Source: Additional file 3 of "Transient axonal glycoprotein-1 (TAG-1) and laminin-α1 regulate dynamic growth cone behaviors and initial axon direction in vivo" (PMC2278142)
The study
The authors film living zebrafish embryos to study how axons from an early brain nucleus, the nucleus of the medial longitudinal fascicle (nucMLF, ventral midbrain), grow out and find their way. They test the roles of TAG-1, a cell adhesion molecule on axons, and laminin-α1, an extracellular matrix protein.

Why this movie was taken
It is the TAG-1 knockdown case, to be compared with uninjected embryos and laminin-α1 mutants. A Tg(pitx2c:gfp) embryo was injected at the 1–4 cell stage with a translation-blocking TAG-1 morpholino. GFP, shown in grey, labels nucMLF neurons, both cell bodies and axons. The yolk was removed; single view, widefield fluorescence, 60× objective, about 29 °C. Ventral view, anterior left, ventral midline up; the image is tilted within a black frame. The excerpt begins at 17 hours post fertilization, one image per minute, played at ten frames per second; file frames are repeated (about 288 distinct of 865). No clock or scale bar is visible in the two frames seen; the green strip at the bottom is unexplained.

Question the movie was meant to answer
How do nucMLF axons and their growth cones behave, and in which directions do they extend, when TAG-1 is reduced?

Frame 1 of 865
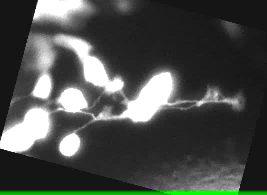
The nucMLF neurons are among the first in the zebrafish brain to send out axons. Normally these axons descend toward the hindbrain and spinal cord, founding the medial longitudinal fascicle, an early scaffold for later axons. Each is steered by a growth cone, whose actin-driven filopodia and lamellipodia test neighbouring axons, cells and matrix. TAG-1 on axon surfaces can support axon adhesion and guidance, while laminin-α1 helps build the basement membrane beneath the neuroepithelium. Here the morpholino should reduce TAG-1, so the test is whether growth cones still advance and keep a posterior heading; GFP reports neuron shape, not how much TAG-1 remains.

At 17 hours, outgrowth is already under way. Two thin axons emerge posteriorly from the large, saturated cell or cell cluster, separate briefly, then rejoin, so some axon contact persists. Their leading end spreads into a splayed growth cone, with a second expansion just behind it, probably a follower's growth cone. Among the anterior cell bodies, slender processes converge, including one from the most lateral neuron, and a veil-like expansion where they meet is probably another growth cone. One fine process also runs anteriorly from a small neuron, but a single frame cannot show whether it is growing that way.

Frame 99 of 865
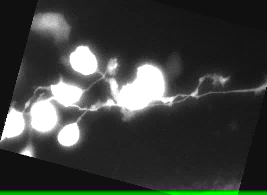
Reduced TAG-1 has not stopped outgrowth: over roughly 33 minutes the lead axon keeps growing posteriorly, its growth cone narrowing as it reaches the edge of the imaged area. The second growth cone proves to belong to a separate follower or a branch. It swings off the leader's shaft toward the midline and spreads filopodia, then bends an arm back posteriorly. From about 20 to 27 minutes that arm bridges to the leader, planting a small foot on its shaft for roughly four minutes, but then lets go and pulls back within a few minutes. So the follower can find its neighbour and touch it, yet the new contact does not hold and does not make it follow. Weak axon–axon adhesion would explain this, although growth cones also release neighbours without any knockdown; its base still touches the leader.

Among the anterior neurons, the central cell extends a process anteriorly that lengthens, curves around a neighbouring soma and ends in ragged tips. This is growth opposite to the expected heading, though whether it is an axon or a transient neurite is unclear. A thin strand also links this cell's side of the group to the medial neuron's axon throughout. The central soma becomes angular and spiky, while the medial neuron rounds up, probably as cells rearrange their attachments.

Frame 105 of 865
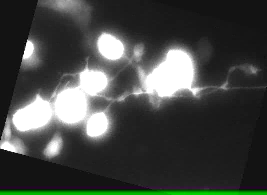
The nucMLF network is essentially unchanged over these roughly two minutes. Every soma and axon shifts together because the field was repositioned and refocused, so the shift is not cell migration or a burst of outgrowth. The follower or branch keeps its arched course: its base remains against the leader's shaft and its compact tip still points posteriorly, with no measurable advance relative to that contact. This fits a pausing growth cone, although two minutes is too short to call it stalled.

The central neuron retains its anterior process, which still curves beside the neighbouring soma, so this contrary projection is not a momentary filopodium. A fine spike toward the midline is clearer and perhaps longer, probably actin-based probing, but the focus change could have revealed it. That change also makes the soma's apparent rounding unreliable. The new view includes more anterior neurons, which were already present; it tells us nothing new about TAG-1's role.

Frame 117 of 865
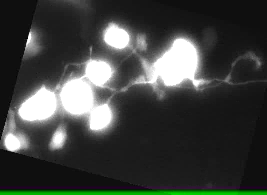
The follower or branch is lengthening without getting any farther back: over about four minutes its shaft bows more toward the midline, while its growth cone hooks laterally, back toward the leader axon. Its base stays on the leader and the tip lies no farther posterior of that contact, so growth is going into the loop. The growth cone is therefore steering more than simply pausing, probably by strengthening adhesions on one side and withdrawing on the other. Reduced TAG-1 might make the leader harder to follow, yet the turn back shows that the heading is still being corrected, though it has not regained contact.

Beside the large cluster, the lateral protrusion narrows into a short stalk with a broader end as a gap opens between it and the soma. This may be a growth cone or exploratory neurite pointing away from the midline. The central neuron's anterior process persists without clear extension.

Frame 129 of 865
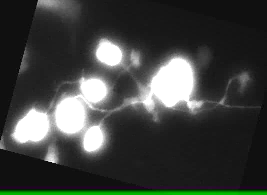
The follower's or branch's growth cone is pulling in its hook and reorganising rather than advancing. Over about four minutes, the curled tip collapses into a compact, ragged cone on a straighter shaft, with one protrusion still aimed laterally toward the leader. Its tip lies slightly closer to the base than before, so the earlier turn has not restored contact. Probably the curled front lost its grip and actomyosin drew it back while new filopodia formed. The leader's shaft remains in place, which argues against general axon withdrawal.

Between the central neuron and the large round soma beside it, an axon is now visible as one smooth path running posteriorly to meet the lateral neuron's process. This contact shows that axons can still converge with TAG-1 reduced. A slight soma shift or refocusing may have uncovered it, so it need not be new growth. The contrary anterior process persists and looks smoother, while the midline-directed spike shortens above a small swelling, consistent with a transient probe.

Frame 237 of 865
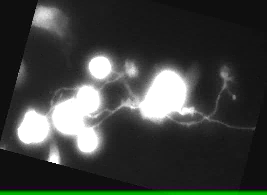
With TAG-1 reduced, the follower's growth cone keeps building axon but does not turn it into posterior progress. Over about 36 minutes its shaft lengthens and straightens toward the midline, while its front splits, about a third of the way through, into a medial tip and a posterolateral arm. That arm reaches out, curls, then thins to a small terminal bulb, probably withdrawing as its adhesions fail. The medial tip is also compact, so neither route yet dominates. The leader still runs posteriorly. Between the cluster and the contact, the two shafts still enclose the loop present from the start, now somewhat wider, and appear to cross at its far end. This favours a separate follower over a branch and fits weak axon–axon adhesion, though tissue movement could also part them.

Beside the large cluster, the lateral protrusion shortens to a low fringe against the soma, so it was probably exploratory, although glare may hide part of it. The strand between the central neuron and the medial neuron's axon is still there, a contact that has lasted since the start. The central neuron's anterior process persists, making this a durable departure from posterior growth.

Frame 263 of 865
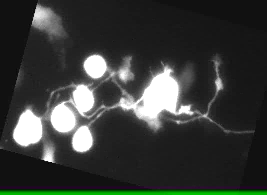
The follower's growth cone has resolved its split in favour of the midline. Over about nine minutes the medial tip spreads into a broad fan of filopodia as the posterolateral arm shrinks into it, and then the fan narrows as a thin process pushes medially, leaving a swelling behind it. Growth cones commonly advance this way, with actin exploring first and microtubules probably consolidating the chosen route. The tip is now farther medial but no farther posterior, so with TAG-1 reduced this axon can extend yet still diverges from its leader, which keeps its posterior course.

The large cluster also sends a small tuft of fine filopodia toward the midline, and these become more prominent after the focus has already sharpened, so they are probably new. The veil-like growth cone beside the medial neuron's axon likewise puts out a pointed extension toward the midline.

Among the anterior neurons, sharper focus shows that the axon beside the central neuron arises from the large round soma, leaving it medially before curving posteriorly. The central neuron's link to the medial neuron's axon and its anterior process both persist.

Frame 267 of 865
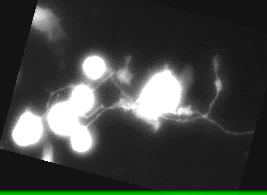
The nucMLF neurons have barely changed in little more than a minute, and the follower's growth cone holds its turn toward the midline. The tip and the swelling behind it keep their positions and the shaft keeps its course from the crossing with the leader, so there is neither clear advance nor collapse. Growth cones commonly advance in short bursts separated by pauses, so one this brief says nothing about whether the medial route is stable with TAG-1 reduced. The leader still runs posteriorly.

The central neuron, the large round soma and the lateral neuron have not fused or swollen: a change in exposure or focus makes their saturated GFP spread, hiding the gaps between them and the first part of the round soma's axon. Beyond that glare, its axon still runs beside the lateral neuron's process, and the central neuron's anterior process also persists. The cluster's fine midline filopodia are masked too, so their apparent loss cannot be read as retraction.

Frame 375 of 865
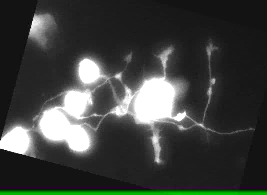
With TAG-1 reduced, outgrowth continues vigorously, but over about 36 minutes most of it runs across the embryo's long axis. The large cluster's small midline tuft becomes a stalk tipped by a splayed growth cone, so it was the start of a sustained process. On the opposite side a short spike lengthens rapidly, then thickens and gains little more. These may be misdirected axons from the cluster, extra neurites, or anterior axons emerging from behind it; saturated GFP hides their origins.

The follower also grows farther toward the midline on a straighter, beaded shaft, its tip alternating between thin and splayed, while the leader keeps its posterior course. Posterior guidance is therefore not lost in every axon.

Among the anterior neurons, the veil-like growth cone beyond the medial neuron's axon opens into a fork. One arm descends to the cluster and thins into a smooth, axon-like arc; the other points to the midline and thins to a spike above a small triangular node. The central neuron's strand reaches that node, so this growth cone was probably its own, and it chose between the usual convergence and the midline. The lateral neuron's axon develops a sharp kink, perhaps from uneven tension as somata shift. The central neuron's anterior process persists, and the reopened gaps between somata confirm that their apparent merging was glare.

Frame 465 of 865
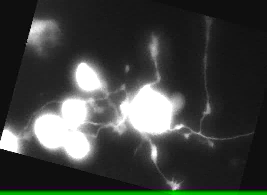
Transverse outgrowth is now outpacing any new posterior growth: over about 30 minutes with TAG-1 reduced, three growth cones advance toward or away from the midline. The follower's tip reaches the medial edge of the view on a straightened shaft, whose swelling slips back toward the leader, probably as membrane and cytoplasm redistribute. The cluster's medial growth cone first sprawls anteriorly, then gathers into a narrower tip and resumes medial growth, so that anterior probe was not consolidated.

The cluster's lateral process had only paused. It thins into an axon-like shaft behind a swelling, then its filopodia-rich cone advances laterally and somewhat posteriorly. These growth cones are motile; what they lack is a shared posterior heading, consistent with a guidance defect.

The leader keeps its course and gains a small lateral protrusion near the crossing. The central neuron pushes a hazy, veil-like front from its posterior side, so it is probably starting another process, this time toward the cluster. The midline-directed arm of the anterior fork shrinks to a small bulb, suggesting withdrawal, although defocus dims whatever stalk remains.

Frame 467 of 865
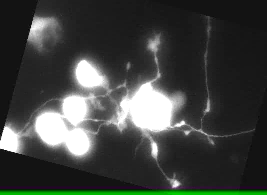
The nucMLF network is almost unchanged over this single-image step of about a minute. A sharper focus and a small shift of the whole field account for most of the apparent difference, including the reopened gaps between the anterior somata, so these cells have not moved apart.

The fine midline-directed process beside the cluster is still whole: a thin stalk joins its terminal bulb to the anterior axons, so the bulb was not cut off. The medial neuron's axon and the central neuron's link to it also persist, so these contacts survive with TAG-1 reduced.

The cluster's lateral growth cone has fewer splayed filopodia and a compact front with one clear spike, probably rapid actin turnover, while the medial cone looks more splayed, partly through focus. Neither gains clear ground. The follower's shaft still runs to the medial edge, but its tip may now lie outside the view. The leader keeps its posterior course.

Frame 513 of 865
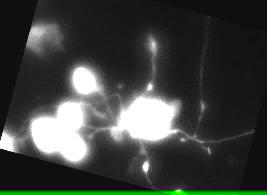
Even with TAG-1 reduced, these axons can still stick together: over about 15 minutes the axons of the large round soma and the lateral neuron zip up slightly, their meeting point moving anteriorly, away from the large cluster, by about a fifth of a soma's width more than the somata themselves drift. The lateral neuron's kink shrinks. Zippering elsewhere reflects a contest in which adhesion pulls axons together and tension pulls them apart (PMC5478281), so residual TAG-1 or other adhesion molecules probably act here. Defocus prevents a judgement on the leader–follower loop.

The cluster's medial process straightens and gains some length relative to its base. Its splayed growth cone narrows, and a swelling appears on the shaft just beyond the cluster, perhaps a packet of membrane and cytoplasm. The lateral growth cone heads laterally and posteriorly until it reaches the edge of the view, where its further progress cannot be measured.

The fine midline-directed process draws its bulb back toward the anterior axons, so withdrawal is again likelier. The leader keeps its posterior course and its small lateral protrusion. Renewed glare, not fusion, hides the gaps between anterior somata.

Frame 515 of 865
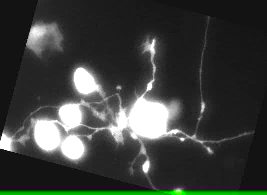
The nucMLF network barely changes in about a minute; what differs is focus, and the sharper view settles details. Behind the cluster, two shafts still separate and meet again near the crossing, so the leader–follower loop remains open. The axons of the large round soma and the lateral neuron do join anterior of the cluster, supporting zippering there, but the lateral neuron's axon keeps a bend at a small triangular swelling, so its kink has not fully flattened. With TAG-1 reduced, these axons can thus both adhere and stay apart.

The fine process beside the cluster is continuous with the central neuron's link: it crosses the medial neuron's axon, bends sharply beneath the bulb and descends to the cluster. The bulb marks what is left of the midline arm at that bend. The cluster's lateral process carries a short side branch, previously blurred, and its medial growth cone still spreads filopodia anteriorly, probably sampling without clear advance. The central neuron's anterior process persists.

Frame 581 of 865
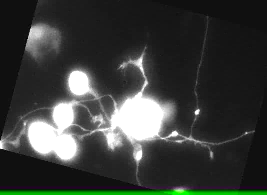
The cluster's medial growth cone is turning anteriorly, giving up its midline advance. Over about 22 minutes with TAG-1 reduced, it hooks, gathers briefly, then forks: the anterior arm lengthens while the medial arm thins. Near the end the medial arm is a long, hair-thin process with a bead in it, and within about three minutes the bead runs back toward the fork and only a short spike remains, so this arm is being withdrawn. The fork also falls back toward the cluster, and the shaft's swelling slides to the cluster's edge. Probably the medial front lost grip and actomyosin shortened the shaft while actin built the anterior arm.

Other structures retreat too. The lateral process's branch curls, then folds into its shaft and disappears; its bright swelling slides back against the cluster; and the bulb beside the cluster sinks into its bend. By contrast, the leader's protrusion lengthens modestly along the leader before bending laterally, while the leader keeps its posterior course.

Sharper focus shows that the hazy veil ends a second process from the central neuron, heading toward the cluster, so this cell extends both anteriorly and posteriorly. The joined anterior axons stay together.

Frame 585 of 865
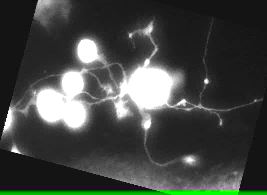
With TAG-1 reduced, the cluster's lateral axon has corrected its heading. A repositioned view shows that it first runs laterally, then turns posteriorly and slightly back toward the leader, ending in a bright growth cone. This is not a turn made in the last minute or so: the same tip was already at the edge of the previous view, so the growth happened out of sight. My reading of this process as mainly transverse was therefore too simple. Its growth cone can still respond to a posterior cue, probably a diffusible or matrix signal, since it shows no visible contact with the leader axon.

The medial growth cone barely advances: its anterior arm tightens to a small tip and trails one fine lateral-directed filopodium, as expected of rapid actin turnover. The central neuron's anterior process reaches a more anterior neuron that the shift brings farther into view, so it may be following or contacting that cell. The leader keeps its course, and the joined anterior axons stay together.

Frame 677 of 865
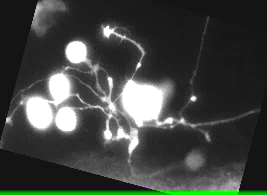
With TAG-1 reduced, the cluster's medial axon now commits to growing anteriorly, against the normal route. Over about 31 minutes its medial spike disappears and the anterior arm becomes a continuous shaft, leaving only a bend where the fork was. Its tip branches and sprays filopodia before gathering into a compact growth cone farther anterior, probably as microtubules stabilise the arm that kept its grip.

The central neuron's second process reaches the other anterior axons, so its veil joins a shared hub. That hub separates from the cluster, leaving a thin, straight strand that runs to the cluster's edge where the medial axon leaves it. The medial axon may therefore come from an anterior neuron and pass behind the cluster, though glare hides the join. From the hub, the hazy lateral veil resolves into two processes: one begins as a narrow spike and thickens to a bulbous tip, while the other narrows to a growth cone near the cluster's lateral axon. A medial process also ends in a club. Axons can thus meet yet fan out instead of continuing posteriorly together.

The lateral axon's tip blurs and gains little ground. The leader keeps its posterior course.

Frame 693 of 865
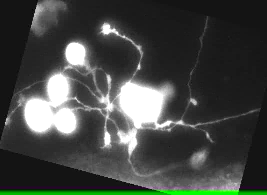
With TAG-1 reduced, the processes fanning out from the anterior hub keep growing laterally, though slowly. Over about five minutes the bulbous one stretches away from the midline and its end flares into a small, filopodia-bearing foot, so the bulb was a growth cone gathering before another short advance. Its neighbour broadens against the lateral axon's swelling, perhaps making contact, though overlap at different depths would look the same.

The cluster's lateral axon briefly comes into focus while the somata blur: it ends in a compact growth cone at another depth, edging slightly posteriorly. The blur in my last note was therefore depth, not degeneration, and this axon still holds its corrected heading.

The medial axon's growth cone withdraws its long looping filopodium without clear advance. The follower's swelling now sits beside a more crooked shaft, suggesting slackening tension and a small side protrusion rather than cargo within the axon. The leader's lateral protrusion thins and lengthens slightly, while the leader itself stays posterior.

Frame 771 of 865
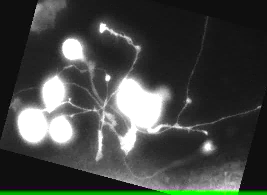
With TAG-1 reduced, the cluster's lateral axon continues to correct its course while other growth cones stay on abnormal routes. Over about 26 minutes its tip moves posteriorly and back toward the leader, fastest around the middle, then slows as a compact cone. It also comes into sharper focus, so it is probably climbing toward the leader's plane. The leader's lateral protrusion hooks round to point at this cone, but no bridge forms across the gap, about half a soma wide, and the protrusion then shortens toward its parent axon.

At the anterior hub, the axons of the large round soma and the lateral neuron unzip: the stretch they share before the hub shrinks by about half, so they spread like spokes. Outward drift of the somata probably raises tension until it outweighs adhesion, yet every axon keeps its hold at the hub. The slim lateral process extends steadily with a blunt, thickened front. The medial club thins to a bulb on a fine stalk without shortening, so its contents have drained or its stalk has been stretched, rather than the process withdrawing.

The medial axon's cone sprays and withdraws filopodia but gains little ground. The follower's swelling returns to a straighter shaft, supporting a side protrusion since withdrawn.

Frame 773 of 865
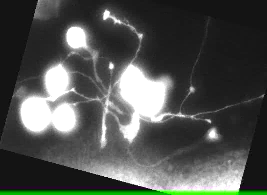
The nucMLF network is essentially unchanged in about a minute: somata, axons and growth cones shift together as the field is repositioned and refocused, so none of this is migration. The lateral axon's compact cone stays about as far from the leader's hooked protrusion, so they remain apart, and the medial axon holds its anterior course.

The new focus refines the anterior hub. The axons do not all meet at one point but join at slightly different places along a straight strand. That strand runs from the medial bulb into the slim lateral process, so these may be two ends of one fibre, or two fibres bundled together. The medial neuron's axon is still bent, so tension is not equal in all the spokes. The hazy loop beside the hub now appears as a short tapered process and a second one curving into the lateral axon's swelling. This makes contact there likelier, although overlap in depth remains possible. With TAG-1 reduced, local adhesion therefore persists among these axons without giving them a common posterior heading.

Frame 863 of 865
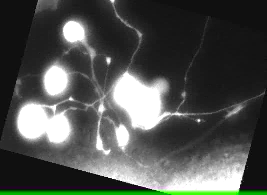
With TAG-1 reduced, the cluster's lateral axon finally reaches the leader's path after its long detour. Over about 30 minutes its compact growth cone advances posteriorly and toward the leader, stretches into a spindle along a straightening shaft, and in the last few minutes meets or overlaps the leader; one view cannot prove adhesion. On the way it passes close to the leader's lateral protrusion, which is shrinking to a bulb on a thin stalk. No bridge is visible, so touch probably did not guide the meeting, though a brief filopodial contact could be missed.

The lateral axon's swelling separates from the cluster as an oval body, still linked to the hub's curved process. It may be a small soma pulling free, or a varicosity whose neck has thinned.

The medial axon's growth cone forks again: a new arm grows toward the midline while the bright anterior front is drawn into it, and the tip leaves the view still off the normal route. At the hub, the large round soma's and lateral neuron's axons zip slightly farther anteriorly again, while the slim process's foot swings from anterior to posterior. Adhesion and posterior correction thus survive, but inconsistently between axons.

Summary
NucMLF neurons extend axons through growth cones: actin-rich protrusions sample the surroundings, and probably microtubules consolidate the chosen arm. In this TAG-1-knockdown embryo, outgrowth was active from 17 to about 21.8 hours post fertilization. By about 33 minutes, the leader was leaving the view posteriorly, while a follower, which initially touched it, swung toward the midline. At 20–27 minutes the follower bridged back to the leader but let go. It forked at about 55 minutes, kept its medial arm, and reached the medial edge by about 155 minutes. From about 90 minutes, two further processes emerged at the large cluster. The medial one advanced, forked, turned anteriorly by about 225 minutes, then forked back toward the midline and left the view. The lateral one turned posteriorly by about 170 minutes, at the edge of view, and reached the leader's path, at least in projection, by 288 minutes. Anterior axons converged on a hub, where two of them zipped together, unzipped and partly zipped again, while other processes fanned out laterally. Thus growth and some adhesion continued without a consistent shared heading.

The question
The movie answers this partly. With TAG-1 reduced, growth cones still advance, pause, fork and withdraw side protrusions, but their directions differ. The leader grows posteriorly throughout (frames 1–863). The follower touches and releases it (63–83) and leaves for the midline (237, 467), the medial axon turns anteriorly, then medially (585, 677, 863), and the lateral axon detours before turning posteriorly (467, 585, 863). The central neuron keeps an anterior process. Uninjected embryos filmed in the same study behave differently: a trailing growth cone creeps along its neighbour, and one that strays outside the nucleus draws back and joins an adjacent axon. Straying alone is therefore normal; what stands out here is the failure to stay after contact. In laminin-α1 mutants of the study, axons also run to the midline but do so together, and a stray cone that reaches a bundle stays on it. These comparisons suggest weakened following rather than failed outgrowth. However, they rest on a few embryos, saturated GFP hides axon origins, no control-morpholino movie is included, and residual TAG-1 is unknown.

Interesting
1. The lateral axon turns posteriorly without visible contact with the leader (585–863), even when passing close to its side protrusion. A diffusible or matrix cue could guide it, although unlabelled axons could also do so. In mouse, the position of these axons relative to the midline is set by a balance of Netrin attraction and Slit repulsion (PMC4118263), so axons that no longer follow a neighbour might be freer to respond to midline cues; that is a guess. Ablating the leader, labelling all axons and disturbing those cues would separate the possibilities.

2. At the hub, two axons zip together (513), unzip (771) and re-zip slightly (863), while the follower holds its leader only for minutes. In cultured olfactory axons, zippering reflects adhesion competing with tension (PMC5478281). Residual TAG-1 or another adhesion molecule may act locally here, with soma movement changing the tension. Confocal imaging, TAG-1 staining and laser cutting of the strand would test this.

3. The two "cluster" processes may not belong to the cluster. A straight strand from the hub lines up with the base of the medial axon (677, 863), and the lateral axon's oval body stays linked to the hub as it separates from the cluster (863). They could be anterior axons passing behind it, and the oval body a small soma or a varicosity. I am unsure which. Sparse membrane labelling with a nuclear marker would decide.

